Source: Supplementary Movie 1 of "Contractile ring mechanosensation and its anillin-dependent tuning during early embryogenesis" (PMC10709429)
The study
The authors film dividing C. elegans embryos in 4D and measure ring closure, ring position and cortical movement from the same recordings, in normal and perturbed cells, to ask how mechanics affects the ring.

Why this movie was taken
It introduces the imaging and ring measurement, using one uncompressed control zygote. Green is endogenously tagged non-muscle myosin II (NMY-2::GFP); the strain also carries a GFP centriole marker. Top left: maximum projection of the cell surface, anterior left. Bottom row: ring en face view, segmented ring (cyan area) and reconstructed ring trajectory (accumulating outlines; their colour code is not stated for this movie). Right: graph of ring closure (blue, % reduction in radius) and eccentricity (orange/tan, displacement of the ring centre as % of initial radius), with a vertical line apparently marking the current time in seconds relative to cytokinesis onset. All panels come from the same embryo. Spinning-disk confocal, 31 slices 1 µm apart, every 5.6 s. No scale bar.

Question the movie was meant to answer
How do surface myosin and the size and position of the contractile ring change over time during division of the zygote?

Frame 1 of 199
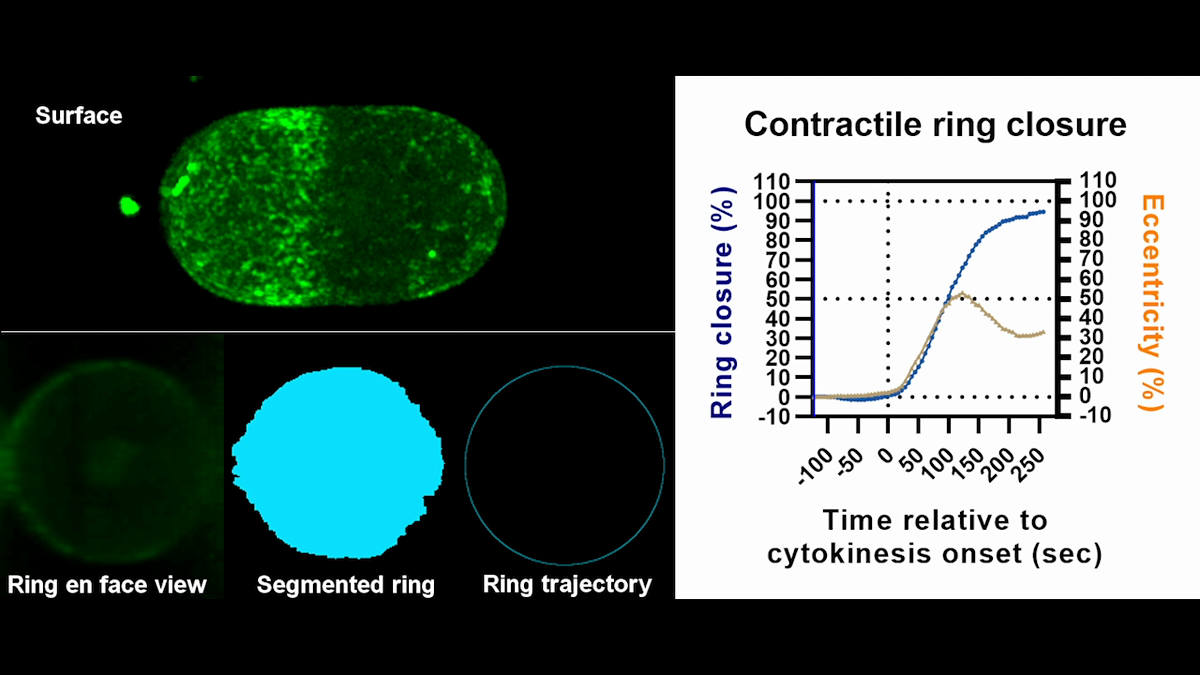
The one-cell C. elegans embryo is about to divide into a larger anterior AB cell and a smaller posterior P1 cell. Its cortex is a thin actin network under the membrane, pulled on by non-muscle myosin II, here seen as NMY-2::GFP. From other work, the anaphase spindle directs RhoA activation at the equator, where formin-built actin and myosin assemble into a ring. As the ring constricts it draws the membrane inward, and cortical flow brings in more material. Furrowing in this zygote is usually lopsided, so the recording follows both ring radius and ring centre, alongside surface myosin.

The cell is now polarised but not yet dividing, roughly two minutes before cytokinesis onset. Myosin patches fill the anterior cortex and are densest along the posterior edge of that domain, next to a myosin-poor zone; a weaker population lies near the posterior pole. This fits the anterior cap maintained by PAR polarity, and the dense band is probably the cap's border rather than an assembled ring. End-on, myosin is only faint around the periphery, the opening spans the full cell cross-section, and closure and eccentricity are both near zero. The bright body outside the anterior end is probably a polar body.

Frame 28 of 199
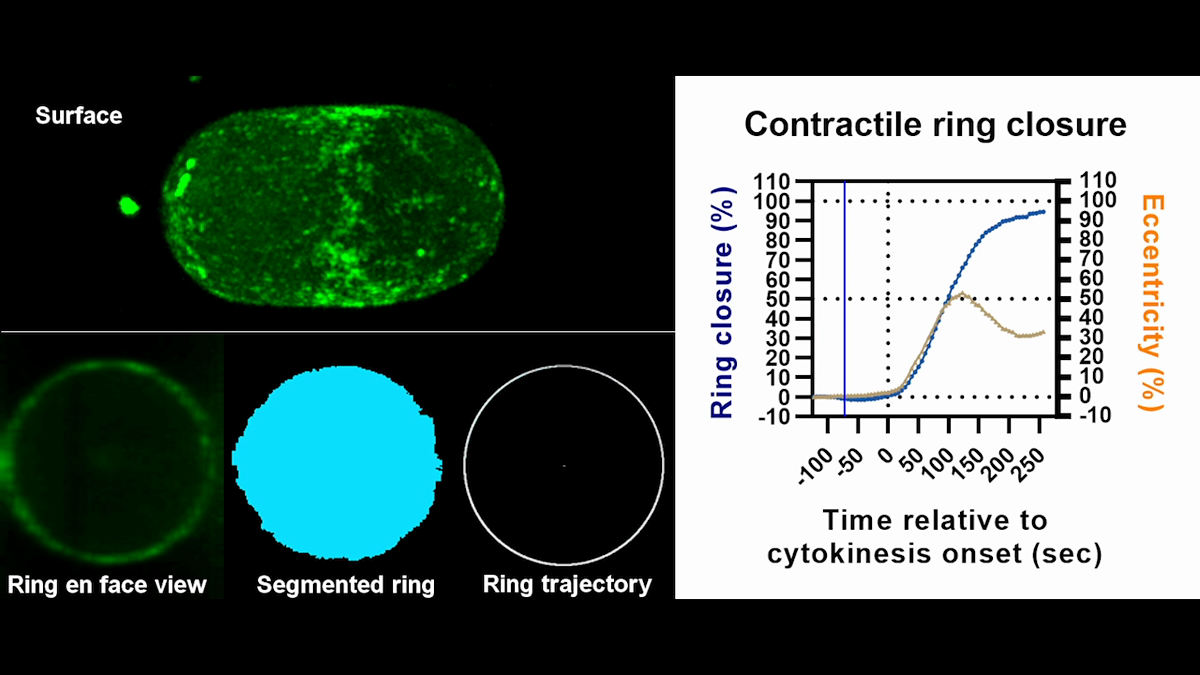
The zygote has swapped its polarity cap for an equatorial division zone. Over roughly 35 s, myosin patches across the anterior cortex faded largely in place: the dense border band lost more than half its excess within about 20 s while the cortex beneath it moved by only 1–2% of cell length. New, coarser patches then appeared about a seventh of the cell length posterior to the old band's centre, first on one side of the cell, and by about 70 s before cytokinesis onset they formed an irregular band around mid-cell. This supports reading the earlier band as the cap's edge.

The switch probably marks anaphase: cap myosin is released, then the spindle midzone and asters focus RhoA activity at the equator, which recruits myosin again. The cortex moved too little to have carried the old band there. Only from about 85 s before onset does the surface begin to slide anteriorly. Myosin also strengthens near the anterior pole, and a patch cluster comes and goes on the posterior cortex.

End-on, myosin now outlines almost the whole circumference, yet closure and eccentricity remain near zero. The ring's material is therefore assembling before measurable constriction, and its patchiness suggests a network not yet compacted.

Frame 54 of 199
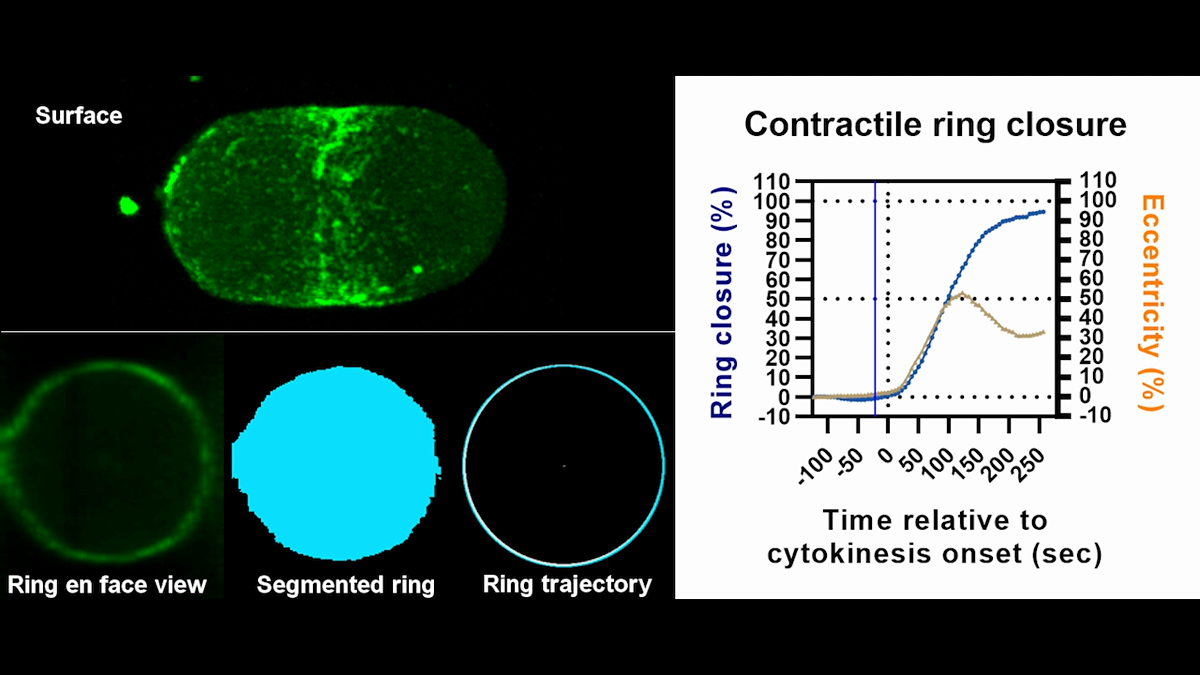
The whole cortex has been sliding toward the anterior while the equatorial network begins to organise into a ring. From about 85 s before onset, myosin patches stream anteriorly at the equator and on both sides of it, at roughly 1% of cell length every 6 s, fastest on the posterior cortex and slowest near the anterior pole. That gradient must compress the network between them, and it carries the equatorial band several percent of the cell length forward. Anterior-directed flow is known in this zygote, but embryos in which it is greatly reduced still build a ring on time [PMC7546906], so flow is unlikely to be the only organiser.

By about 20 s before onset, part of the coarse band has condensed into a narrow, nearly continuous line close to the band's anterior edge, with looser patches behind it. This late tightening is probably myosin contracting the network and aligning its filaments, helped by the flow.

Anterior polar myosin strengthened until roughly 55 s before onset, then thinned to a rim, and the posterior cortex lost most of its patches, partly because they were swept toward the equator. Aster signals probably help clear the poles too. End-on, the arc at one margin is slightly richer in myosin than the opposite one, while closure stays near zero and eccentricity barely exceeds it.

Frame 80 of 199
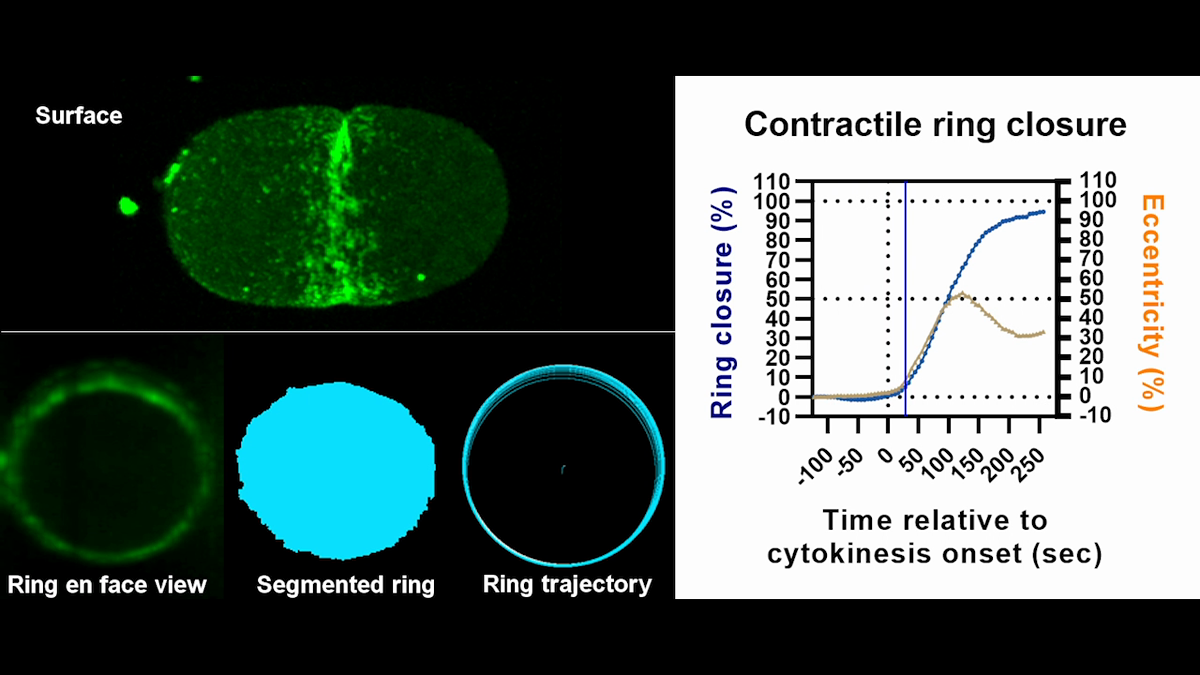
The ring has begun to constrict, and it does so from one side. Around cytokinesis onset the anterior-directed flow gave way to flow converging on the equator: the anterior flank reversed and now moves toward the band, while the posterior flank keeps advancing. The narrow line I described earlier dissolved into a broader, coarse band centred slightly farther posterior, and that band condensed into a dense line, mostly between about 15 and 30 s after onset. Convergence is several times faster on the margin where the surface dips first and deepest; the opposite margin indents later and keeps loose patches in slower-moving cortex.

End-on, one arc moves inward while the far side stays almost still, so closure and eccentricity rise together to several percent, with eccentricity slightly ahead. This arc was already a little richer in myosin before onset and has since roughly doubled its signal, while the opposite arc has barely changed. That fits a small local difference being amplified, with contraction drawing in and aligning filaments, although it does not show which comes first. In other work on this zygote, lopsided furrowing depends on anillin and septins [PMC12013513], which are not labelled here. The flanking cortex stays sparse, consistent with tension concentrating at the equator.

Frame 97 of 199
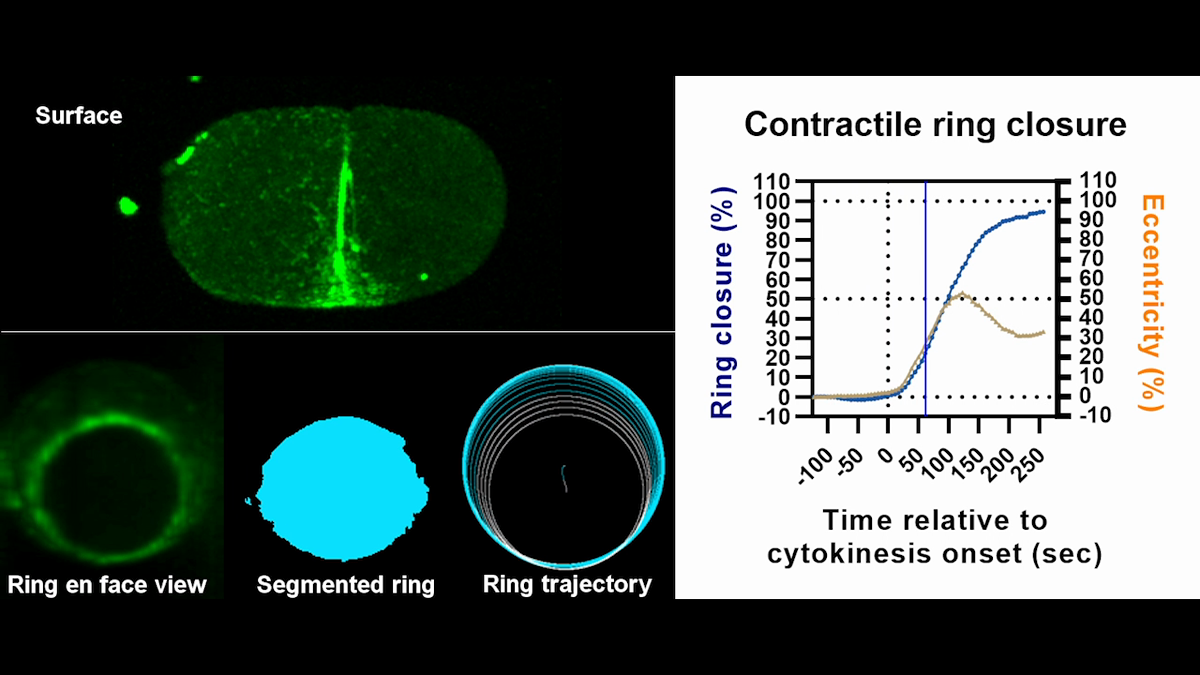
The ring has entered fast constriction, and almost all the ingression comes from the leading side. Between roughly 30 and 60 s after onset, closure climbs from several percent to the low twenties, with eccentricity slightly higher. If one edge stays put, the centre must shift by about as much as the radius shrinks, and the trajectory shows this: outlines step inward on the leading arc but nearly coincide opposite. The lagging margin's slight early dent has not deepened.

On the leading side, myosin has compacted from a ragged band into a thin, dense line, and end-on this arc is the brightest. The lagging cortex still holds a broad fan of patches whose width hardly changes, so compaction and ingression advance together around the circumference, supporting the amplification idea without proving it.

Cortex streams into the furrow from both daughters' sides, about twice as fast at the leading margin as at the lagging one. A bright rod on the anterior surface, next to a faint round body pressed against the cell, is probably the second polar body and its remnants rather than cortical myosin. It rides the cortex toward the ingressing side by about 7% of cell length. The posterior and lagging cortex do not shift with it, which favours pulling by the leading furrow over rotation of the whole cortex.

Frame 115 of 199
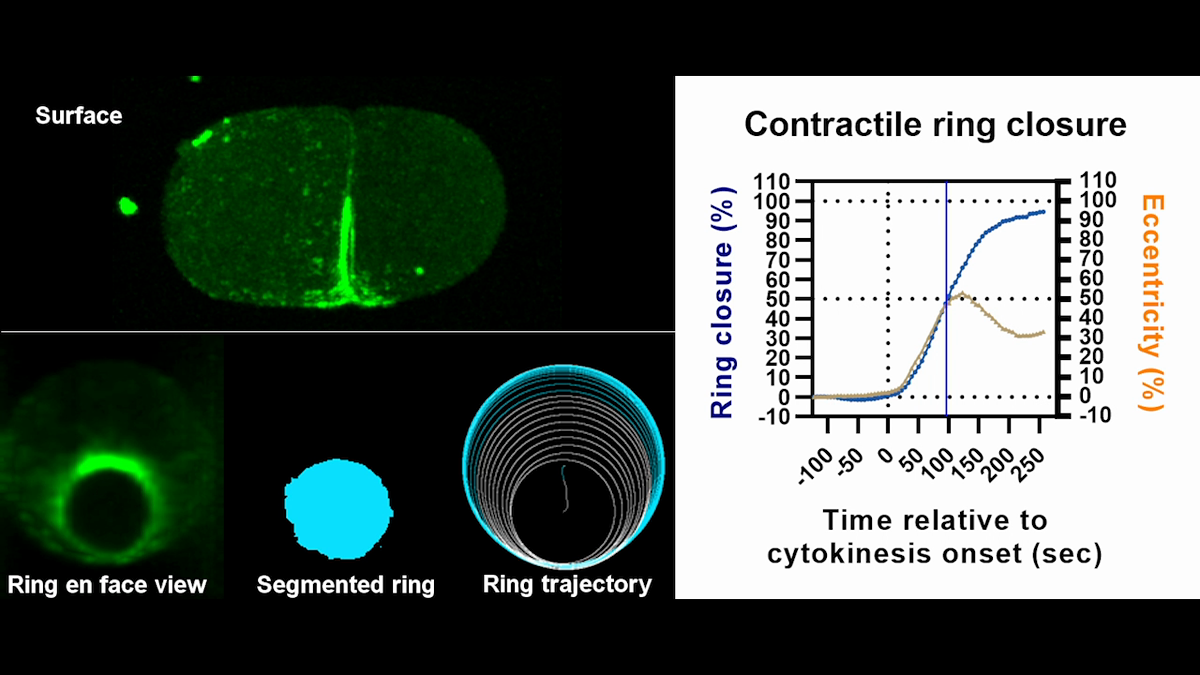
The ring is now in its fastest phase so far, and the leading arc still does nearly all the travelling. Between about 60 and 97 s after onset, closure rises from the low twenties to nearly 50%, and eccentricity ends at about the same value, as expected if one side stays anchored. The radius shrinks at a nearly steady rate although the perimeter has almost halved, so each remaining unit of ring must be shortening faster. In other work, cortical compression into the ring and the myosin it brings have been proposed to sustain this through positive feedback [PMC6063732].

The leading arc does thicken and brighten end-on, its myosin at least doubling per unit length as it shortens, whereas the lagging arc changes little. Behind it, only a faint line marks the new AB–P1 boundary, so little myosin is left in the ingressed furrow. The lagging band, wide until now, starts to narrow as its flanking patches move inward, but its margin shows only a slight notch.

The probable polar body keeps riding toward the leading furrow, so polar cortex is still being drawn that way. The daughters' cortices already differ: AB keeps scattered myosin patches while P1 is almost clear of them.

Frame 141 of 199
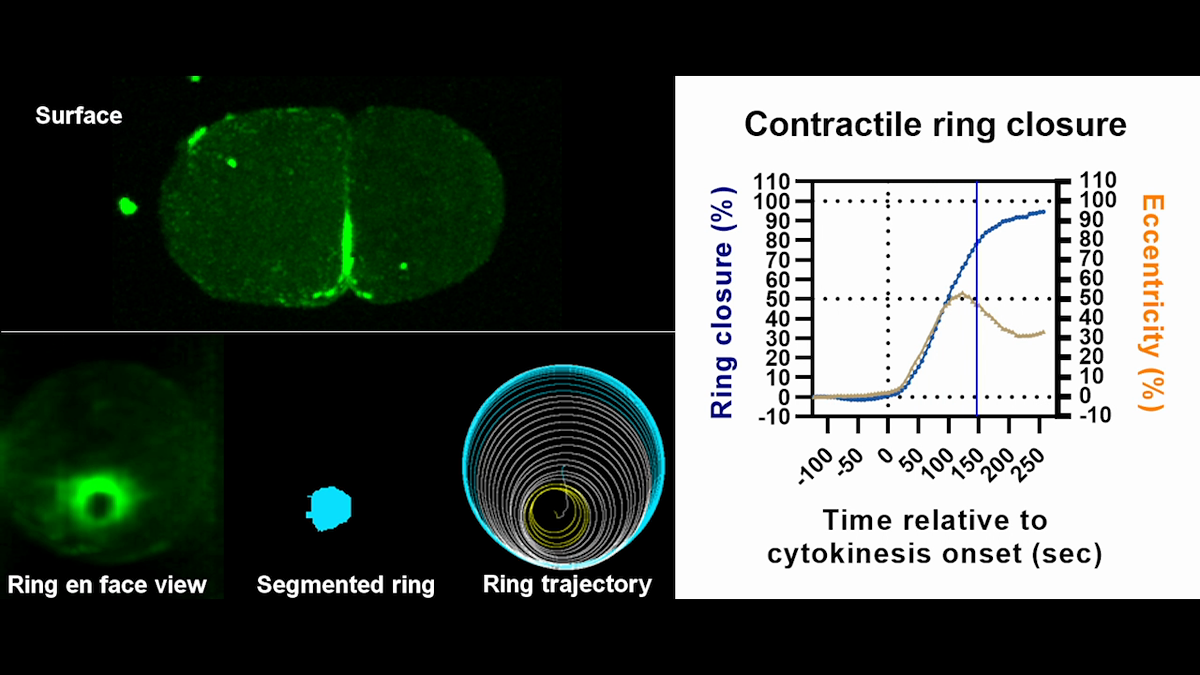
The ring has switched sides: the lagging cortex is now being drawn in, and by the end of this interval the leading edge has come to a halt. From about 97 to 147 s after onset, closure rises from roughly 50% to 78%, while eccentricity peaks just above 50% near 120–125 s and then falls to the high forties. Until the peak the leading edge still moves faster; afterwards the lagging edge does, and the leading edge stops at about 135–140 s, when closure is 72–75%. In other work the ring of this embryo meets the spindle midzone at a radius of about 3.5 µm, from a cell radius of about 14.7 µm, or roughly 76% closure [PMC6063732]. The match makes midzone contact a good candidate for the halt, though the midzone is not visible here.

At the lagging margin, flanking myosin clumps slope into a deepening V, so this cortex is folding inward with its patches still loose. Cortical convergence continues there while it dies away on the leading side, and the probable polar body stops and drifts back toward the anterior pole. End-on, the leading arc stays brightest until late, then myosin becomes more even around the small opening. The lagging arc has probably compacted enough to pull.

A compact spot appears in AB near the leading margin, while the spot in P1 moves toward the furrow. Both are probably labelled centrioles.

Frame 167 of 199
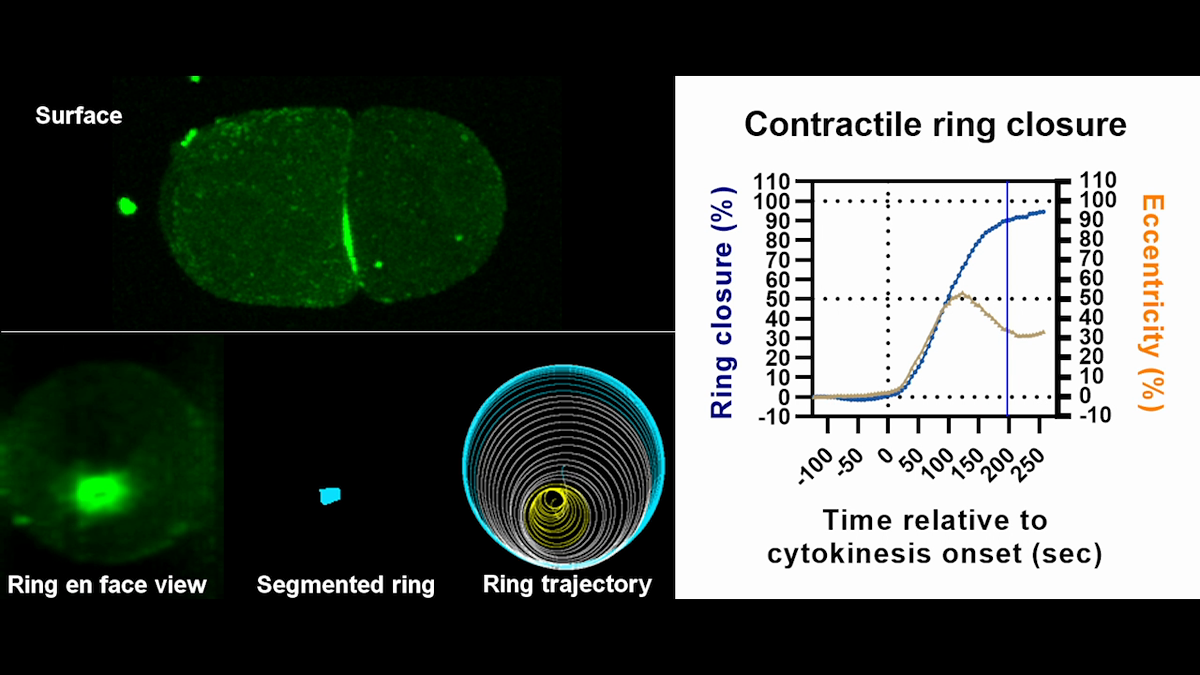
The two sides of the ring have fully exchanged roles: the former leading edge stays put, and the lagging cortex now does nearly all the travelling. Between about 147 and 197 s after onset, closure slows, rising from 78% to about 90%, while eccentricity falls to about 34–35%. A centre shift as large as the radius loss requires a stationary leading edge, and the newest outlines bunch on that side. The leading arc is probably held at the spindle midzone, toward which the other side is now closing; compression of midzone microtubules could also explain the slowing.

At the lagging margin, the V of myosin clumps disappears by about 180–190 s, probably through ingression plus disassembly, leaving AB and P1 closely apposed. End-on, myosin crowds around an opening that becomes too small to resolve, and the last dark spot at its centre is gone by about 195 s, so the filled centre does not prove closure.

A second P1 spot appears toward the posterior pole at about 155 s while the first nears the furrow. They are probably separating centrioles. The AB spot fades from the surface view by about 185 s.

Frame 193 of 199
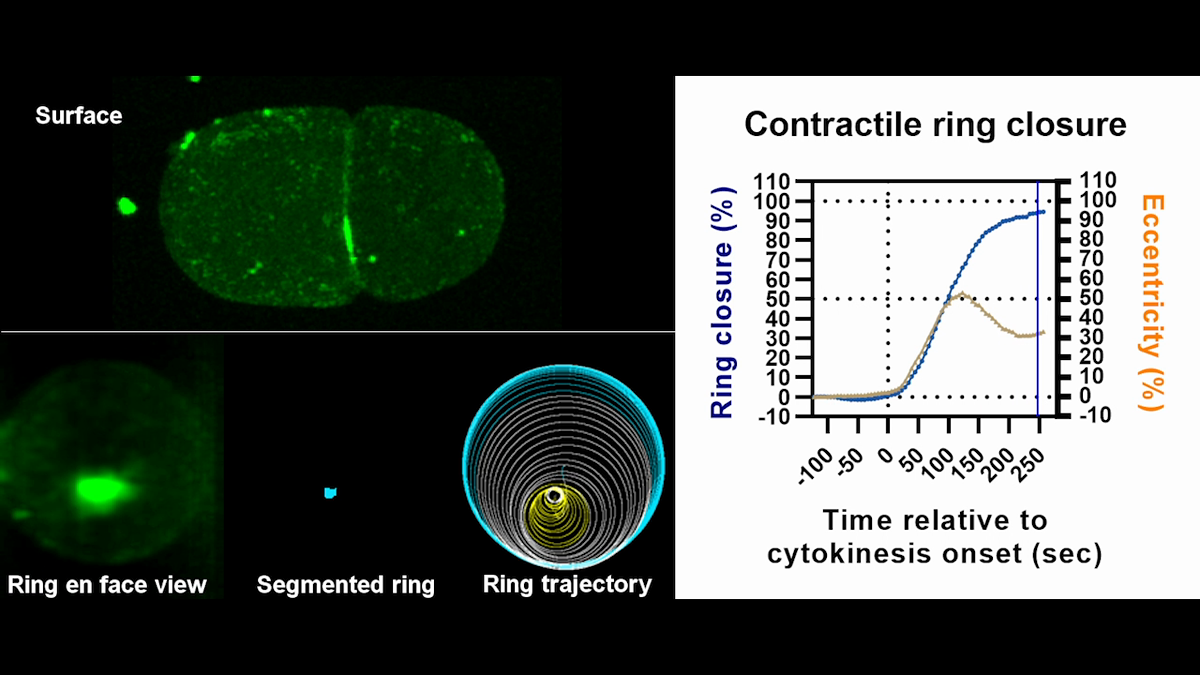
The ring is in its slow final phase, closing almost in place while both daughters' cortices regain coarser myosin patches. Between about 197 and 247 s after onset, closure rises only from 90% to about 94%. Eccentricity bottoms out near 31% by roughly 215–230 s, then edges up, so the lagging cortex's catch-up is over and the ring's centre stays well off the cell axis. Resistance from the compressed midzone could explain the crawl, but the opening is now only a few pixels wide, so the last small changes are weakly measured.

End-on, myosin forms one compact mass with no visible opening, and the mass itself shrinks slightly. At the surface, its streak on the AB–P1 boundary shortens by about 30%, consistent with the remnant still contracting or shedding myosin. Neither shows that the cells have separated; abscission comes later in other work.

Patches multiply on both daughters. AB keeps the denser and coarser set, but P1, almost bare during fast constriction, gains proportionally more. The cortex is probably rebuilding its network as division signalling fades, with renewed RhoA pulses a possible cause.

